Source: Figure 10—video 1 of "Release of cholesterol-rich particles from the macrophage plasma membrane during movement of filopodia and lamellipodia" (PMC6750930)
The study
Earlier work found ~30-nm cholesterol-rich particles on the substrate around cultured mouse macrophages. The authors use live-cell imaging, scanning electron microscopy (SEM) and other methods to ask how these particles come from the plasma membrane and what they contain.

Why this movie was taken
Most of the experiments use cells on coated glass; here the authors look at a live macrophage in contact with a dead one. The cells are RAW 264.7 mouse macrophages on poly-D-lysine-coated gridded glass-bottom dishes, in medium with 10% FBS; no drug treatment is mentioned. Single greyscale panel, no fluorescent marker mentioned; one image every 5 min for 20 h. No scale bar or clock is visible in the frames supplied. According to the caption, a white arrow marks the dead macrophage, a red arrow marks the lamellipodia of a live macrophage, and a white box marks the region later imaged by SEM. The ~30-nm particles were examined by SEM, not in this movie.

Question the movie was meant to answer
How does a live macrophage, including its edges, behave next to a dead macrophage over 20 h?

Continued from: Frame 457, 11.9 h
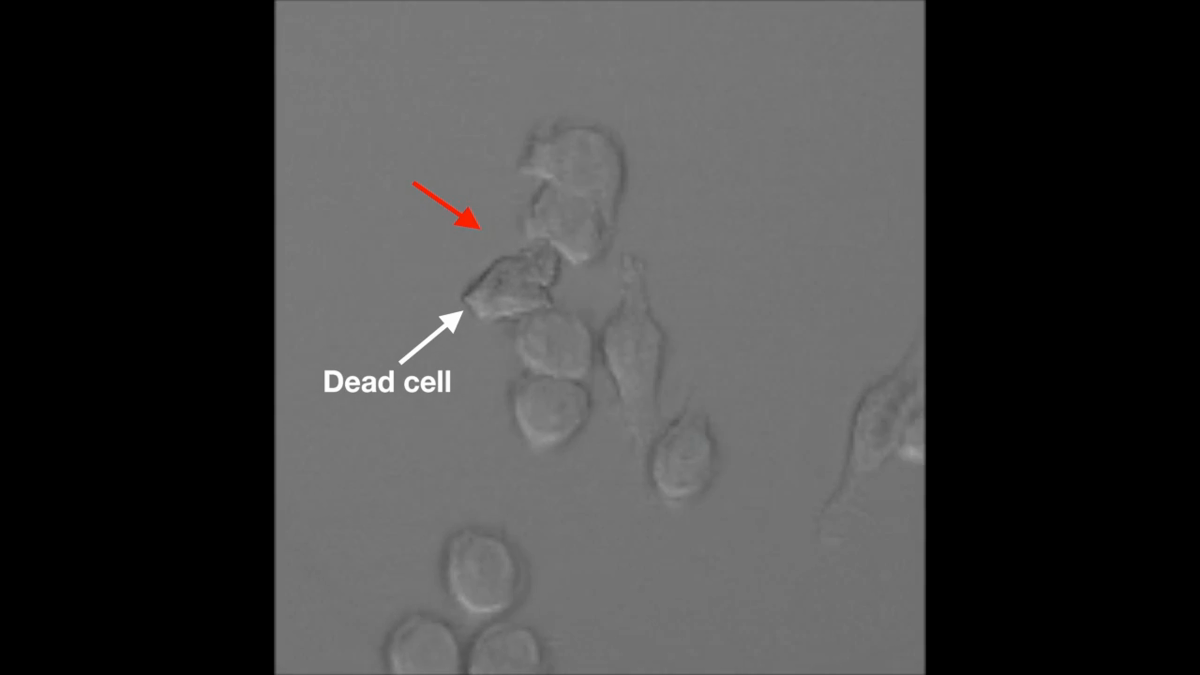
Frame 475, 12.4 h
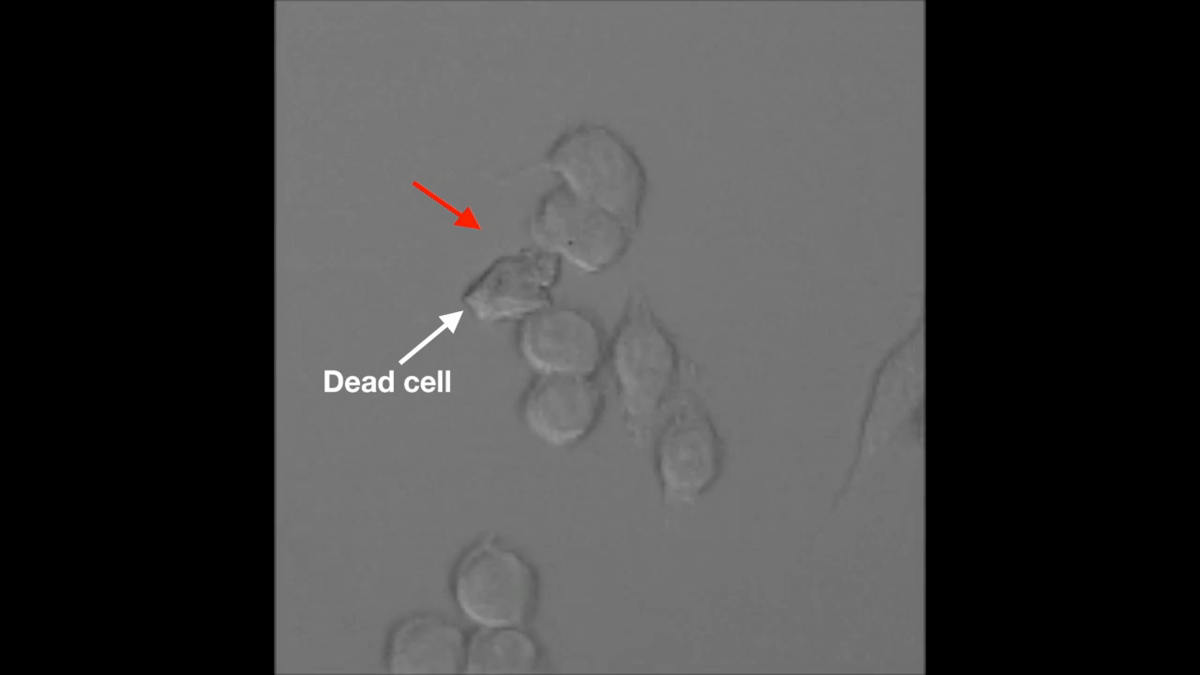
The upper live macrophage trades its ruffle for a fine filament as its body moves farther from the corpse. The ruffle has collapsed into a smooth margin by 12.1 h, and a hair-like strand already extends from it then and persists at 12.4 h. Its outer tip stays in almost the same place while the cell body backs away, and a strand reached nearly the same spot at 11.5-11.8 h, before the ruffle. This favours a retraction fibre held at its tip by an older adhesion, although a filopodium of bundled actin that has anchored could look the same. The lower cell stays beside the corpse's knob without forming a cup, and the corpse keeps its folds.

The lower daughter respreads: it lengthens by 12.1 h, grows a ragged fringe by 12.3 h, then extends a thin upper edge toward its spindle-shaped sister and a small sheet at its opposite end. The sister loses much of its slender upper process by 12.4 h and shortens, probably through contraction. At the field's edge, the spread tip narrows back to a taut tail as the cell body shifts, so protrusion there was brief.

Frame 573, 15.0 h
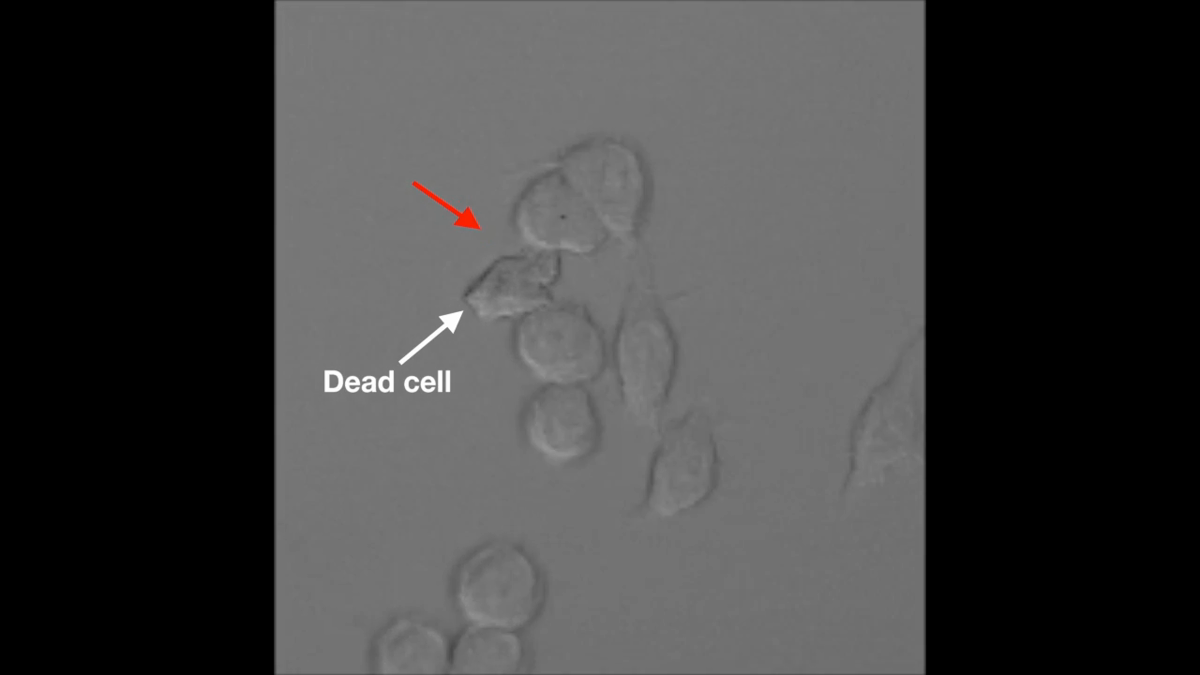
The live macrophage touching the corpse probes past it and pulls back, again without engulfing it. The lower cell of the pair spreads a low, ragged margin over the knob's top at 12.7-12.9 h, then lifts its rounded body away by 13.0 h while a thin tether still runs down to the knob. That tether is probably membrane held by adhesion to the corpse or the substrate beside it. By 14.0 h the cell has moved down alongside the knob with a thin leading margin. It withdraws by 14.4 h, leaving faint streaks on the vacated substrate at 14.5 h. These may be retraction fibres or adherent membrane remnants, and they are no longer evident at 15.0 h. Actin-driven spreading followed by actomyosin contraction would explain the cycle. The corpse's folds persist, so even this closer contact forms no cup.

The upper cell's filament keeps its tip nearly fixed through 13.9 h. A faint piece seems separated from the cell at 14.0 h, and little remains by 14.4 h. An anchored retraction fibre that finally broke or was drawn in would fit, and it outlived the broader protrusions.

The spindle-shaped daughter shortens by 13.7 h, regrows its upper process by 14.0 h, loses much of it by 14.6 h, then extends a thin veil almost to the upper cell's tapered end by 15.0 h. Its sister twice rounds and respreads, probably through weakly stabilised adhesion.

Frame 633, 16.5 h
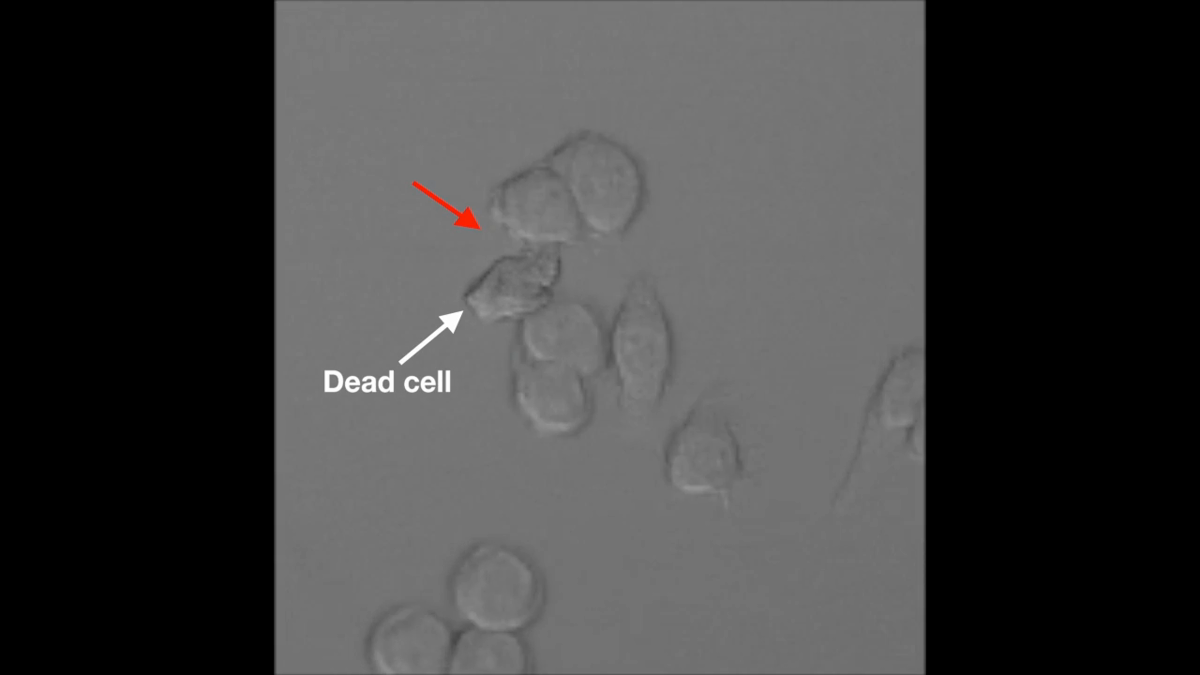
The live macrophage above the corpse presses onto it twice in this interval, then crawls off rather than wrapping it. At 15.1 h it narrows and presses over the side of the corpse's knob. By 15.5 h it has withdrawn toward the arrow, spreading a low, ragged margin there and leaving short, faint strands beside the knob. These are probably retraction fibres or adherent membrane remnants. At 15.6 h its body dips back down over the same side of the knob, and by 15.8 h it has rounded off again with a thin lower corner. That corner touches the corpse's upper edge at 15.9 h, turns ragged at 16.1 h, smooths, and gives way to a small ruffle near the arrow by 16.5 h. Actin protrusion and contraction are therefore still alternating. The corpse keeps its main folds, and no cup forms.

Below the corpse, the lower of two long-rounded cells loses its round outline and presses up beneath its neighbour by 16.5 h, suggesting renewed spreading.

The spindle daughter loses her upper veil by 15.1 h, then regrows and shortens her process repeatedly, so contact with the upper cell was brief. Her sister puts out a short tail at 15.8 h and a longer, frill-tipped tether at 16.1 h, retracts both within one image step, and later compacts, keeping a thin veil and one fine strand.

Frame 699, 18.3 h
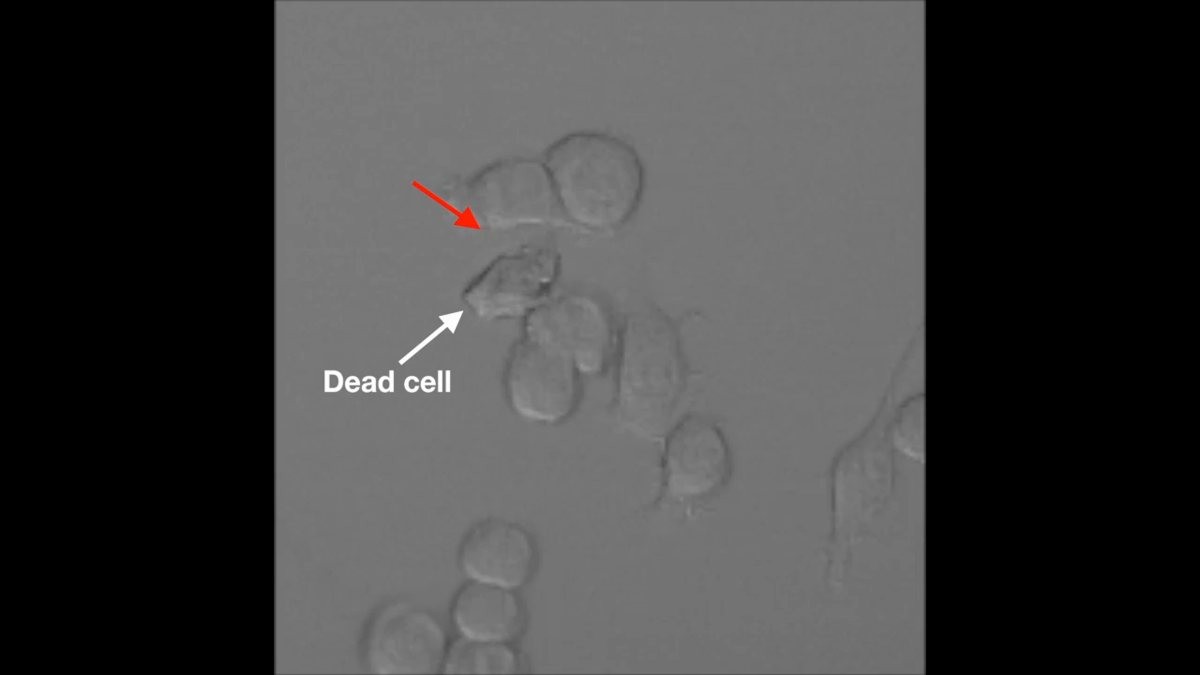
A rounded macrophage in the cluster far below the corpse divides: one large, smooth cell at 17.6 h is two smaller, stacked cells by 17.8 h, so the population is still proliferating.

Beside the corpse, the live cell dips a thin corner toward the knob at 17.3 h and withdraws by 17.6 h. At 18.1 h a low, ragged lobe at the arrow tip meets the corpse's upper edge. By 18.3 h it is gone, leaving a straight, taut lower edge and a faint, frilled fringe on the far side, probably because protrusion has shifted away from the corpse while contraction tightens the near side. The corpse keeps its main folds without a cup.

Below the corpse, the lower of the two cells is round again by 17.0 h, so its spreading was brief. Its upper neighbour, however, stops being round: it extends a lobe down the lower cell's flank and, from about 17.3 h, lies more closely over the corpse's lower corner. This may be spreading onto the corpse or simply crowding.

The spindle daughter extends a frilled upper process by 17.6 h, then flattens broadly by 18.3 h, reaching her sister and keeping lateral strands. At the field's edge, the macrophage crawls along its downward process behind a forked front, trailing a thin tail; that process was therefore leading here, not a tail.

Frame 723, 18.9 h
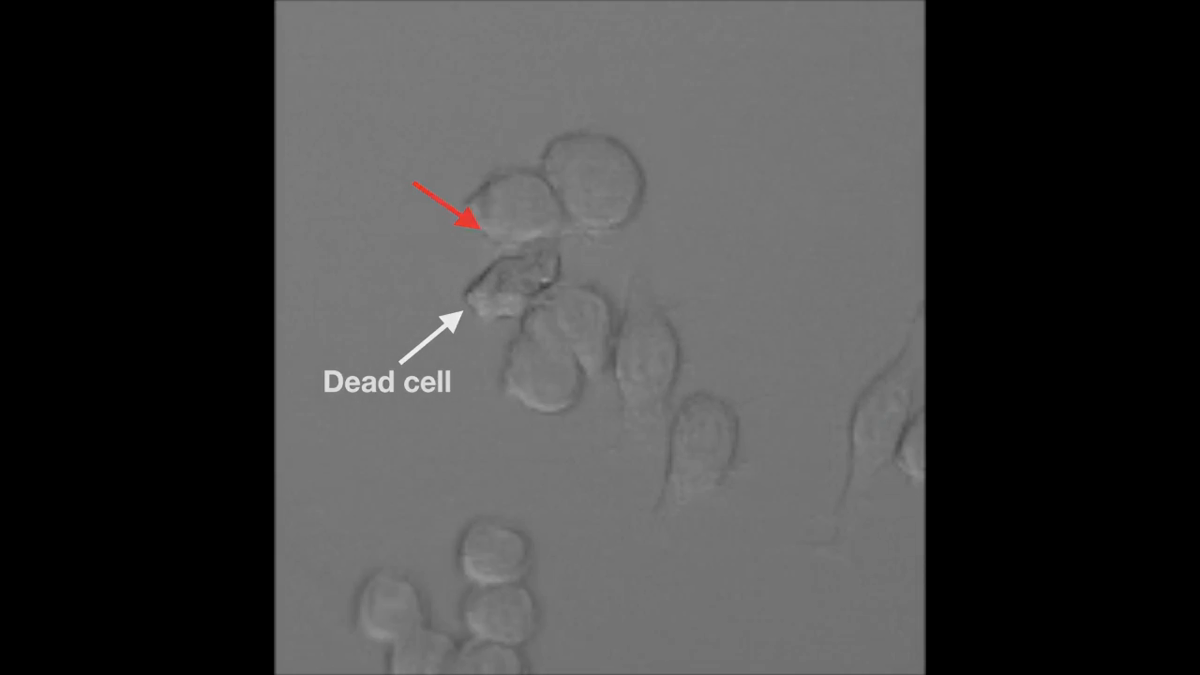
The live macrophage swings its protrusion back toward the corpse, touches it and partly withdraws. The far-side fringe collapses by 18.5 h as the taut lower edge bows outward. By 18.6 h a thin lobe passes the arrow tip onto the corpse's upper side, and at 18.7 h the narrowed body follows, its margin lying over the corpse's upper edge. By 18.9 h the cell is broader and has pulled back, though a thin margin still lies against the knob. Actin assembly at the near side followed by contraction probably explains this. From below, the neighbouring live cell lays a ragged margin over the corpse's lower corner at 18.7 h, so the corpse is touched on two sides, yet it keeps its main folds and no cup forms.

In the lower cluster, a second large, rounded macrophage divides: it is single at 18.7 h and a dumbbell of two smaller bodies joined by a neck at 18.9 h, as in late cytokinesis.

The spindle daughter narrows from her broad spread, while her sister flattens and draws out a fine tail. The field's-edge macrophage reverses, its forked front thinning to a strand with a faint branched end, probably a retraction fibre; its lead was therefore temporary.

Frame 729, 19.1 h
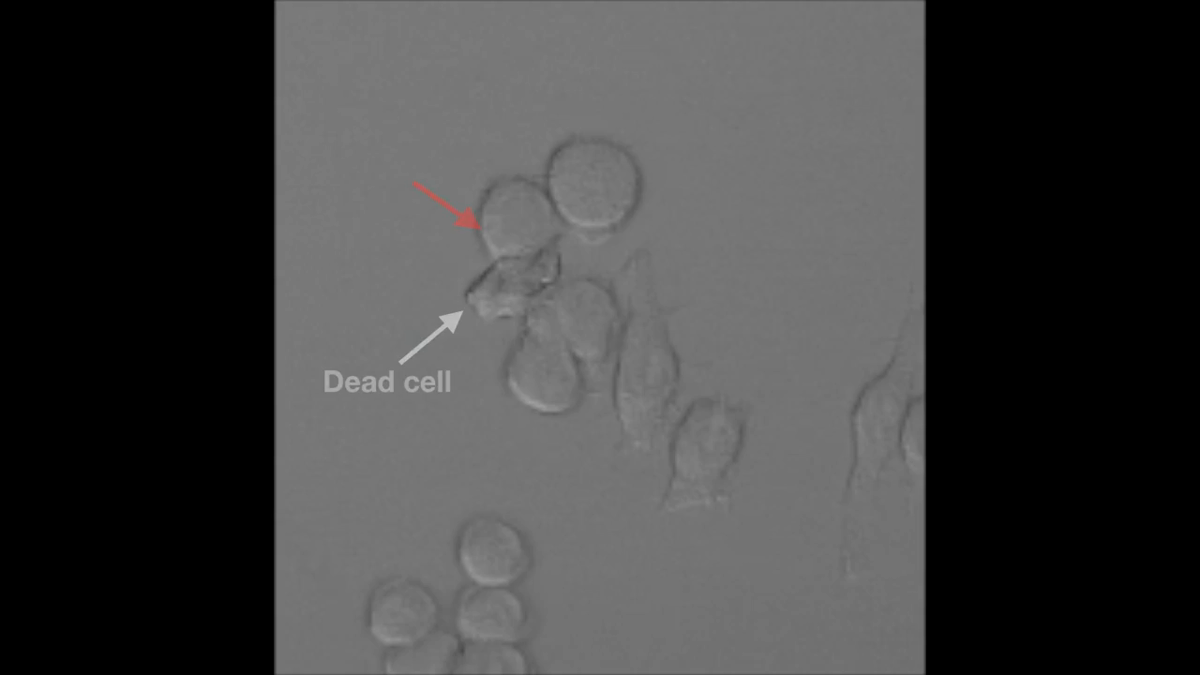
The marked live macrophage contracts its flank and presses down onto the corpse, again without wrapping it. Its outer margin draws in to the arrow tip, the body narrows, and its lower end now sits against the corpse's upper edge. Cortical actomyosin contraction on one side with weak adhesion toward the corpse probably explains this. The corpse's folds persist, with no cup. The images are a held still until the last step, so the speed of these changes is uncertain.

Its partner becomes smoother and rounder, with only a small thin lip beneath. This could be ordinary detachment or mitotic rounding; only later division would tell.

Below the corpse, one cell becomes teardrop-shaped with its neck toward the corpse. The spindle daughter regrows a tapered upper process, while her sister replaces the fine tail with a short, fringed sheet. The field's-edge macrophage loses its branched end, but a faint process now reaches farther, which weakens my retraction-fibre reading and suggests renewed protrusion.

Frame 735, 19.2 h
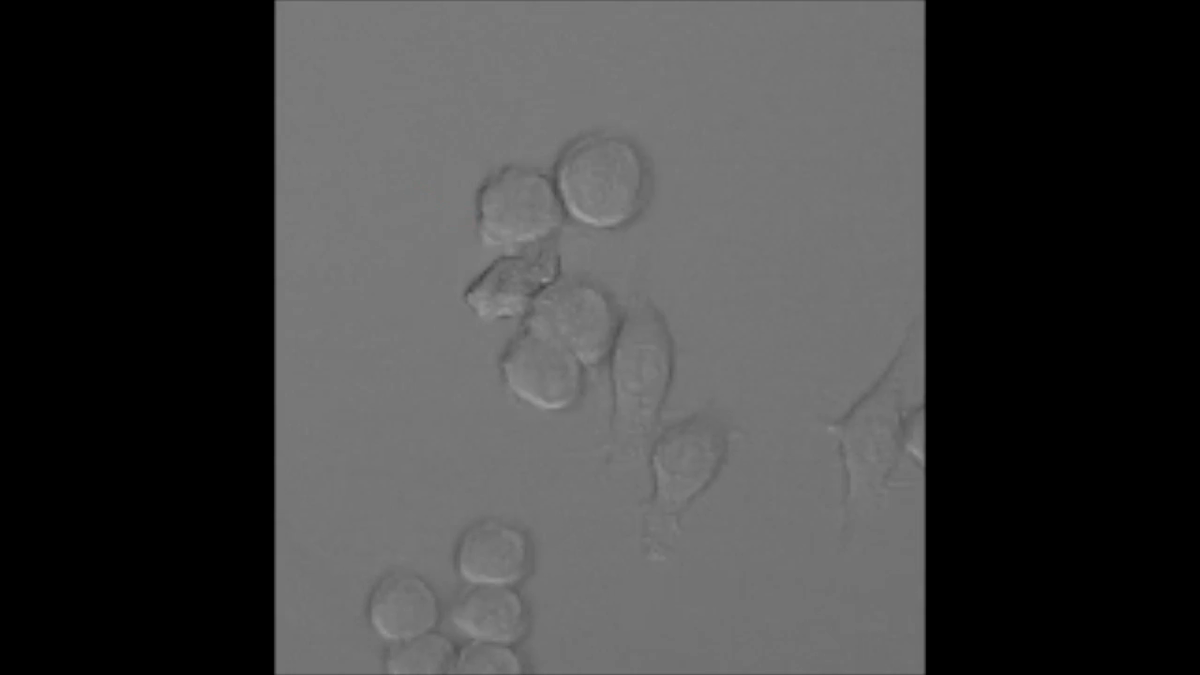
The marked live macrophage releases the corpse and ruffles as it backs off, so the close press at 19.1 h was another passing contact. Its body shifts up, opening a gap above most of the corpse, while a low, ragged fringe forms along its lower edge. Contraction pulling the body from weak contacts probably combines with renewed actin protrusion, though the fringe could be membrane still held by adhesions. The corpse's folds persist, with no cup. The images are held until the last step, so the order of these changes is unresolved.

The partner loses its last thin lip and is now smoothly round, still compatible with mitotic rounding but not yet division. Below the corpse, the teardrop cell's neck disappears, either withdrawn or covered by its neighbour, which now bulges toward the corpse.

The spindle daughter retracts her upper process, while her sister extends a narrow, frilled tail. The field's-edge macrophage withdraws much of its lower process and puts out a short lateral spike, so its renewed protrusion was again short-lived.

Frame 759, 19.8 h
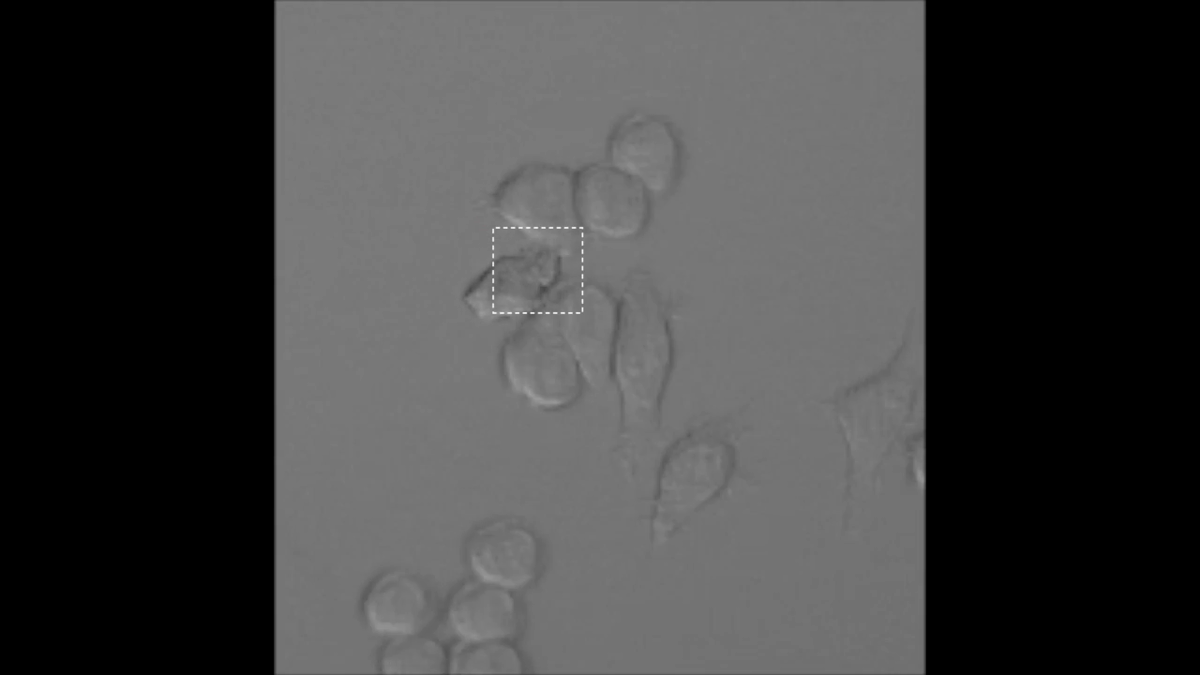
The partner of the marked macrophage divides, confirming that its rounding was mitotic. It stays a large smooth sphere through 19.5 h, elongates by 19.7 h, probably in anaphase, and is two smaller rounded daughters by 19.8 h. Cytokinesis by an actomyosin ring would fit this speed, though no furrow is resolved.

The marked cell meanwhile spreads again toward the corpse: its ragged fringe gives way to a low, thin margin over the corpse's upper edge, while short strands persist on its outer flank, either filopodia or retraction fibres. The corpse keeps its folds, with no cup. The authors' box now covers this contact zone for SEM, where membrane left by repeated edge turnover could be sought; this movie cannot show it.

Below the corpse, one cell narrows to a wedge between its neighbours. The spindle daughter sends a frilled process toward the corpse by 19.5 h and largely withdraws it by 19.8 h. Her sister loses her tail, then re-extends a shorter one with fine strands. The field's-edge macrophage narrows, then flattens broadly.

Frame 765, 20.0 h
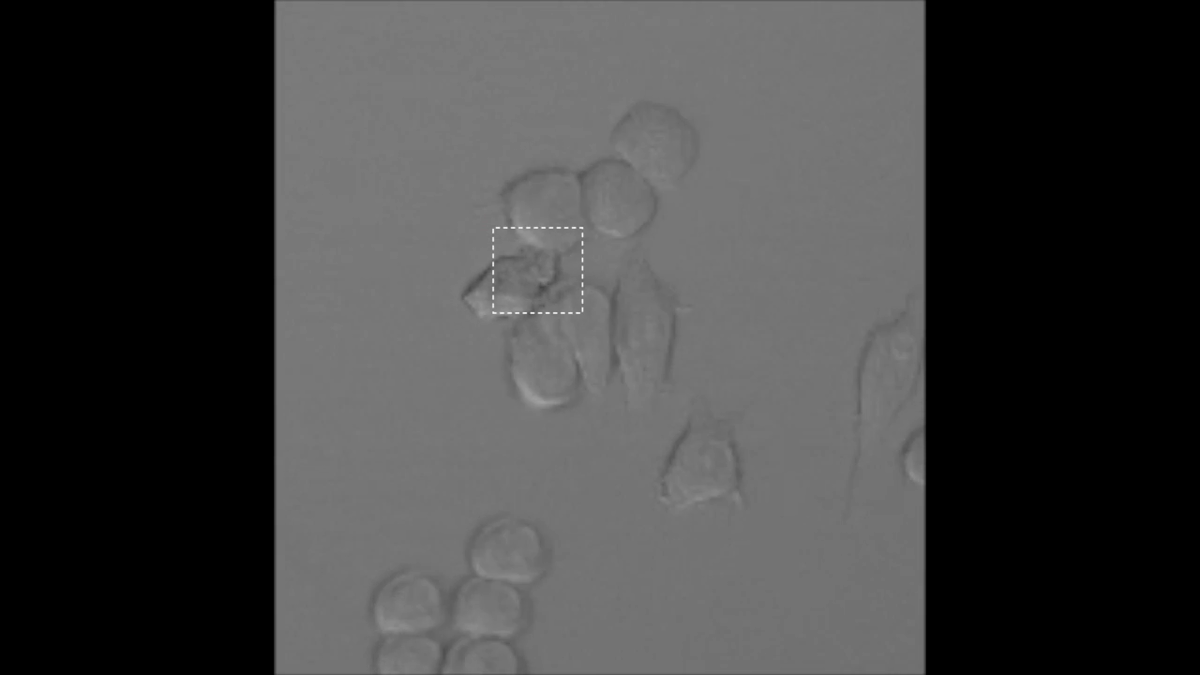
The marked macrophage ends the movie by rounding up while still touching the corpse. Its thin margin smooths into a curved edge against the knob, and its outer flank draws inward, probably by cortical contraction. The short strands on that flank stay roughly in place but fade as the body withdraws, which favours retraction fibres over filopodia. After 20 h the corpse keeps its folds: repeated contact, but no visible engulfment. This contact zone therefore has a history of edge advance and withdrawal that could deposit membrane, which only the SEM can test.

The new daughters leave mitosis unevenly: the upper one broadens and loses its steep sides, probably as adhesions reform, while the lower stays round.

The spindle daughter withdraws her lower process and advances a pointed tip upward, keeping a lateral spike. Her sister replaces her tail with a broad, frilled edge, and the field's-edge macrophage narrows again, drawing its flattened sheet in but leaving a long tail.

